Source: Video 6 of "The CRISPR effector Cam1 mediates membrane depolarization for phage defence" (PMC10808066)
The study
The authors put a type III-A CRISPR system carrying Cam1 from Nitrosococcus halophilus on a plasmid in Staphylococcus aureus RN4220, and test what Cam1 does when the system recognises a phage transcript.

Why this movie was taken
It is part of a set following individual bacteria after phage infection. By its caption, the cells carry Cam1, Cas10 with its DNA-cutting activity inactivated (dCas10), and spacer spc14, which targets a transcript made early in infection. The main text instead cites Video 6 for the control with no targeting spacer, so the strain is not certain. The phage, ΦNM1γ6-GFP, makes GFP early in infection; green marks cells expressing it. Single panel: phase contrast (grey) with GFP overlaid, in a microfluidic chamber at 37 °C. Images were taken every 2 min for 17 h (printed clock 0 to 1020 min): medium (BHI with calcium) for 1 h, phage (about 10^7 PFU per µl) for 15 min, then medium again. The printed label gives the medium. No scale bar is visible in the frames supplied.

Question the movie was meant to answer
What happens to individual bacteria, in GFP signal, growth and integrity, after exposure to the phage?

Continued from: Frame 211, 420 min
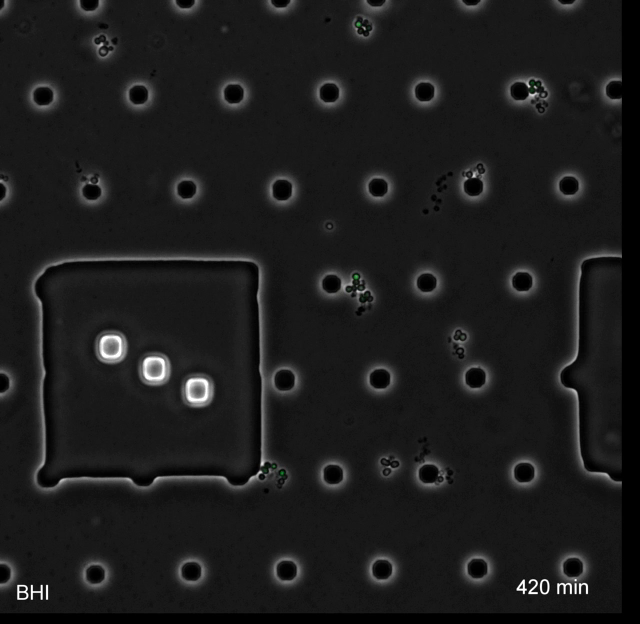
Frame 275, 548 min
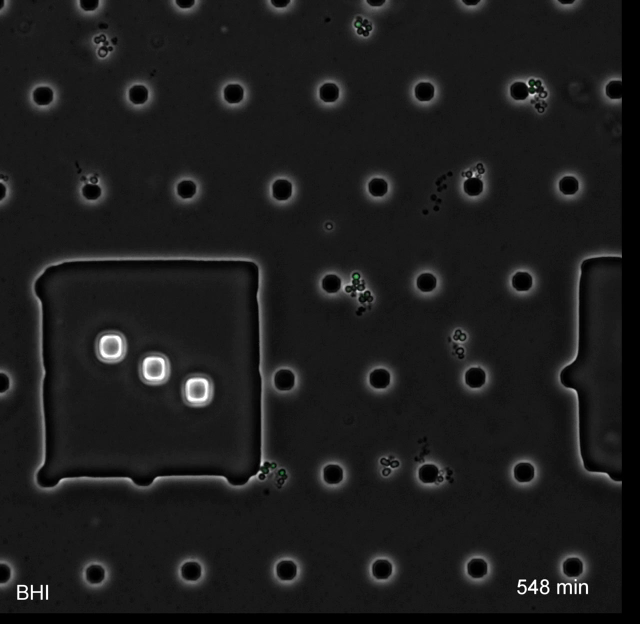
The persistent cocci remain at a standstill, with no visible division or new rupture over another 128 min, time for almost two doublings at the pre-phage pace. The GFP-positive cells in the corner cluster, the large group, the far group and the group at the upper edge keep the same positions and outlines, and their signal falls by only about another fifth, far more slowly than before 420 min. These envelopes still hold protein.

The dark remnants also persist almost unchanged, so wall digestion has probably stopped, perhaps because flow removed the endolysin or it lost activity.

Many GFP-negative bodies have pale centres and dark rims, which could mean lost cytoplasmic density. The largest of them, at the foot of the group beyond the post above the large pillar, has become brighter inside and wider than before, still as a single cell, so this is swelling rather than growth. An intact outline or retained GFP does not show viability. About eight hours after phage arrived, no regrowth or second infection wave is visible. Cell death, stalled infection or, if spc14 is present, Cam1-dependent arrest all remain possible.

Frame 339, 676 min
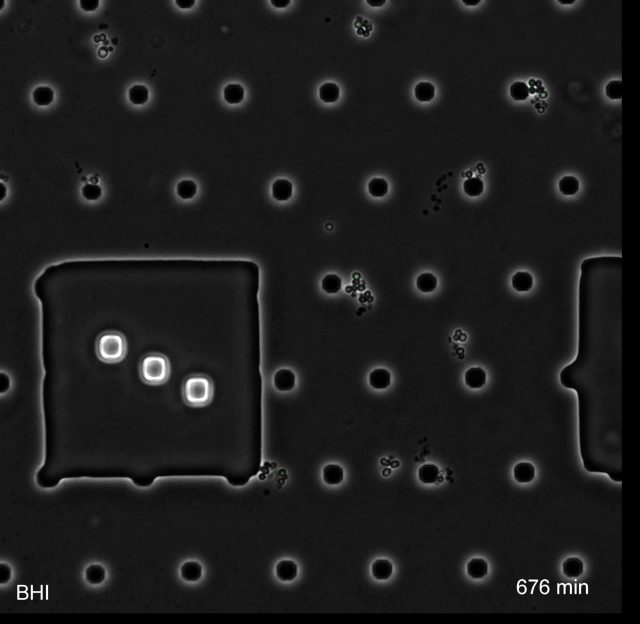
The persistent cocci stay arrested and lose most of their remaining GFP, with no visible division over another 128 min. The signal holds until about 600 min and then falls in every positive group together, most in the corner cluster, where hardly any is left, and by more than half in the large, far and upper-edge groups. Cell outlines and positions barely change, and cells in separate groups fade over the same hour, so individual ruptures do not explain it. Bleaching, a shared change in illumination or medium, or gradual leakage and proteolysis without new synthesis are likelier.

A small dark body settles above the large pillar's top edge by 622 min and then stays put without visible enlargement. It may be a coccus or a wall remnant carried by flow; its origin is not seen.

More than ten hours after phage arrived, no cell recovers or newly gains GFP. Such a long standstill increasingly suggests lost viability, but cannot separate failed infection from Cam1-dependent arrest.

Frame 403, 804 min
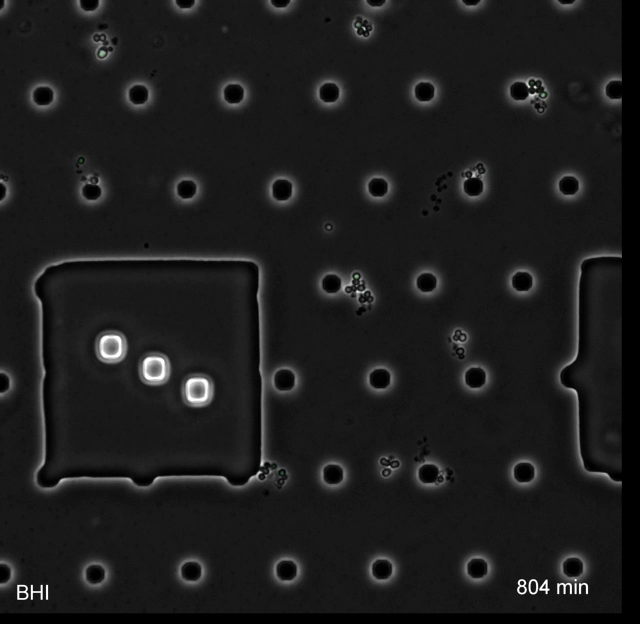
The persistent cocci remain arrested, but a GFP-positive coccus is carried in and lodges above the remnants at the post beyond the large pillar's top edge. It is absent at 762 min, sits a little way off at 768 min and is in its final place by 774 min, still there at 804 min. A cell that arrives already fluorescent was infected elsewhere, so this is neither a remnant switching on phage genes nor evidence of a second infection wave here.

The second change is local. In the group beyond that post, the large pale lowest coccus, which had been weakly positive early on and then lost its signal, begins to regain it. The signal is faint from about 760 min and clearer by 796 to 804 min, while the cell keeps its place and its neighbours show no such gain, so rearrangement or focus does not explain it well. Renewed phage gene expression is possible, but the cell is swollen and bright inside, so a change in a dying cell, including autofluorescence, is also possible.

Elsewhere what little GFP remains changes little, with no division or new rupture. Over 12 hours after phage, arrest shows no sign of reversing.

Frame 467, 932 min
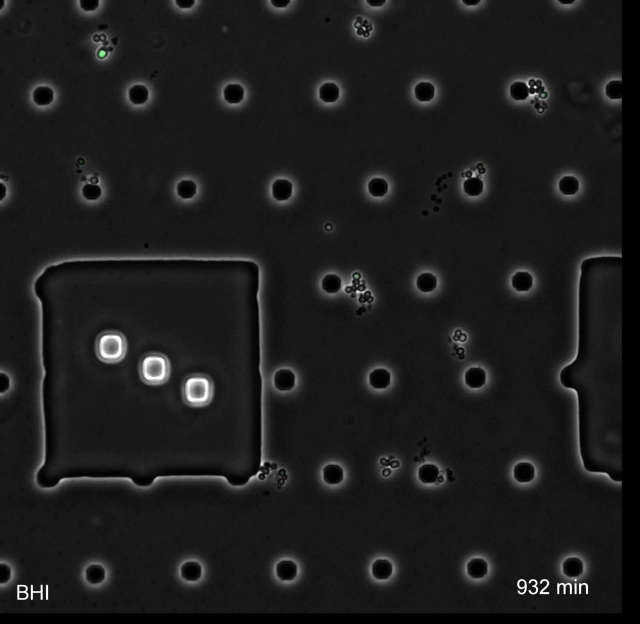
One coccus keeps gaining GFP-channel signal while the rest of the population stays at a standstill. It is the large pale lowest cell of the group beyond the post above the large pillar, and it climbs most steeply between about 804 and 846 min, then more slowly to become the brightest cell at 932 min, without division or rupture. Neighbouring cells show no comparable gain.

If this is phage-made GFP, the cell must still have working ribosomes and an energy supply about 12 hours after phage arrived. It was weakly positive in the first hours and then lost that signal, so a stalled first infection that resumed is possible, as is reinfection by lingering phage. Yet this coccus had swollen and become bright inside long before the rise, as no healthy coccus here does. Autofluorescence of a dying cell, or recovery of cytoplasmic pH around GFP it already held, therefore remain real alternatives.

The coccus that lodged nearby dims, and the last traces in the corner and far groups fade further. One such cell does not amount to recovery or a second wave.

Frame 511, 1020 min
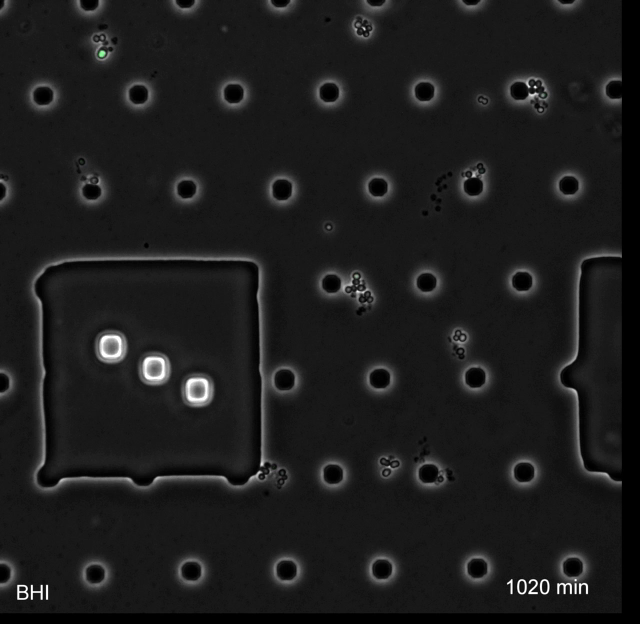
The cocci end the movie still arrested, with no outgrowth in fresh BHI about 16 hours after phage arrived. The late-brightening coccus holds its signal at a plateau, but neither divides nor bursts. It has stayed positive for over three hours, whereas many first-wave cells emptied within 30 to 80 min of turning positive. If its signal is phage-made GFP, the infection has probably stalled before lysis; if not, the cell may simply be dead.

The coccus that lodged nearby fades almost to background. A pale, GFP-negative pair appears beside the far post at about 1000 min and stays put, so flow probably carried it in; it is not regrowth.

Overall, most brightly expressing cells lost their GFP abruptly, as in lysis, while a minority kept their envelopes without recovering. Any immunity present did not visibly protect this population. That does not by itself name the strain: the no-spacer control would behave this way, and so might Cam1 acting without Cas10's DNA cutting if it were overwhelmed at this phage dose.

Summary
*Staphylococcus aureus* cocci growing as attached clusters were infected with ΦNM1γ6-GFP, whose reporter marks early phage gene expression. Before phage, the cells doubled about every 70 min. GFP appeared faintly at 82 min and was clear in most groups by 88 to 92 min, about 20 min after phage arrived. Sisters differed because each coccus is infected separately. From 106 to about 164 min, most bright cells lost GFP within 2 to 4 min, some leaving shrunken dark remnants, as expected if phage holin and endolysin breach the envelope. A few dim or dark cocci instead gained GFP slowly, until about 250 min. Cells that kept their outlines stopped dividing, a few failed suddenly at 300 to 350 min, and the rest faded over hours. One swollen cell brightened from about 760 to 932 min.

If spc14 is present, Cas10 should sense the early transcript and make cyclic oligoadenylates that activate Cam1, which depolarises the membrane (PMC12642688) and could cause arrest. None of these steps is visible here.

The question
Largely answered for the cells' fate; the strain remains open. After phage exposure, most groups expressed GFP (88–92 min), growth ceased, and most bright cells lost their contents (106–164 min). No group grew out through 1020 min, and no field-wide second wave of GFP appeared. The 92, 124, 164, 420 and 1020 min frames show the sequence.

The set's no-spacer movie at the same dose looks much the same: widespread GFP, staggered losses, arrested survivors and no outgrowth. The movie with spc14 and intact Cas10 shows little GFP and large colonies, as does the dCas10–spc14 movie at a tenth of the phage dose. So these cells show no visible protection, either because no targeting spacer is present or because Cam1 without DNA cutting is overwhelmed at this dose. Arrest alone is not a sign of Cam1. GFP loss does not prove lysis, nor retention viability.

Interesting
1. Fate is related to brightness. Bright cells were mostly lost abruptly, whereas the few that kept their GFP were dimmer, as in the upper-edge group. Weak expression could reflect fewer phage genomes or stalled infection. Moderate confidence, since crowding hides dim cells. Test: track single cells with labelled phage DNA at several phage doses.

2. Some cells expressed late and slowly. A pair in the upper-edge group, dark at 104 min, brightened until about 250 min, well after most bright cells had burst; one then emptied at 344–348 min. Late expressers also appear in the no-spacer movie, so Cam1 is not required. They may be slow hosts or cells infected by progeny. High confidence in the rise. Test: phage-neutralising antibody after the 15 min exposure.

3. Cells ended in two forms: shrunken dark bodies, as in the two late-expressing neighbouring groups, and full-sized outlines with pale centres, as in the free-standing group (420 min). One pale cell swelled before regaining GFP-channel signal some 12 hours after phage. These could be endolysin-digested remnants and cells that lost cytoplasmic density while keeping their wall; the late signal could be phage GFP or autofluorescence. The difference is clear; the cause is uncertain. Test: membrane-potential, permeability and wall dyes, a second fluorescence channel, and lysis-defective phage.

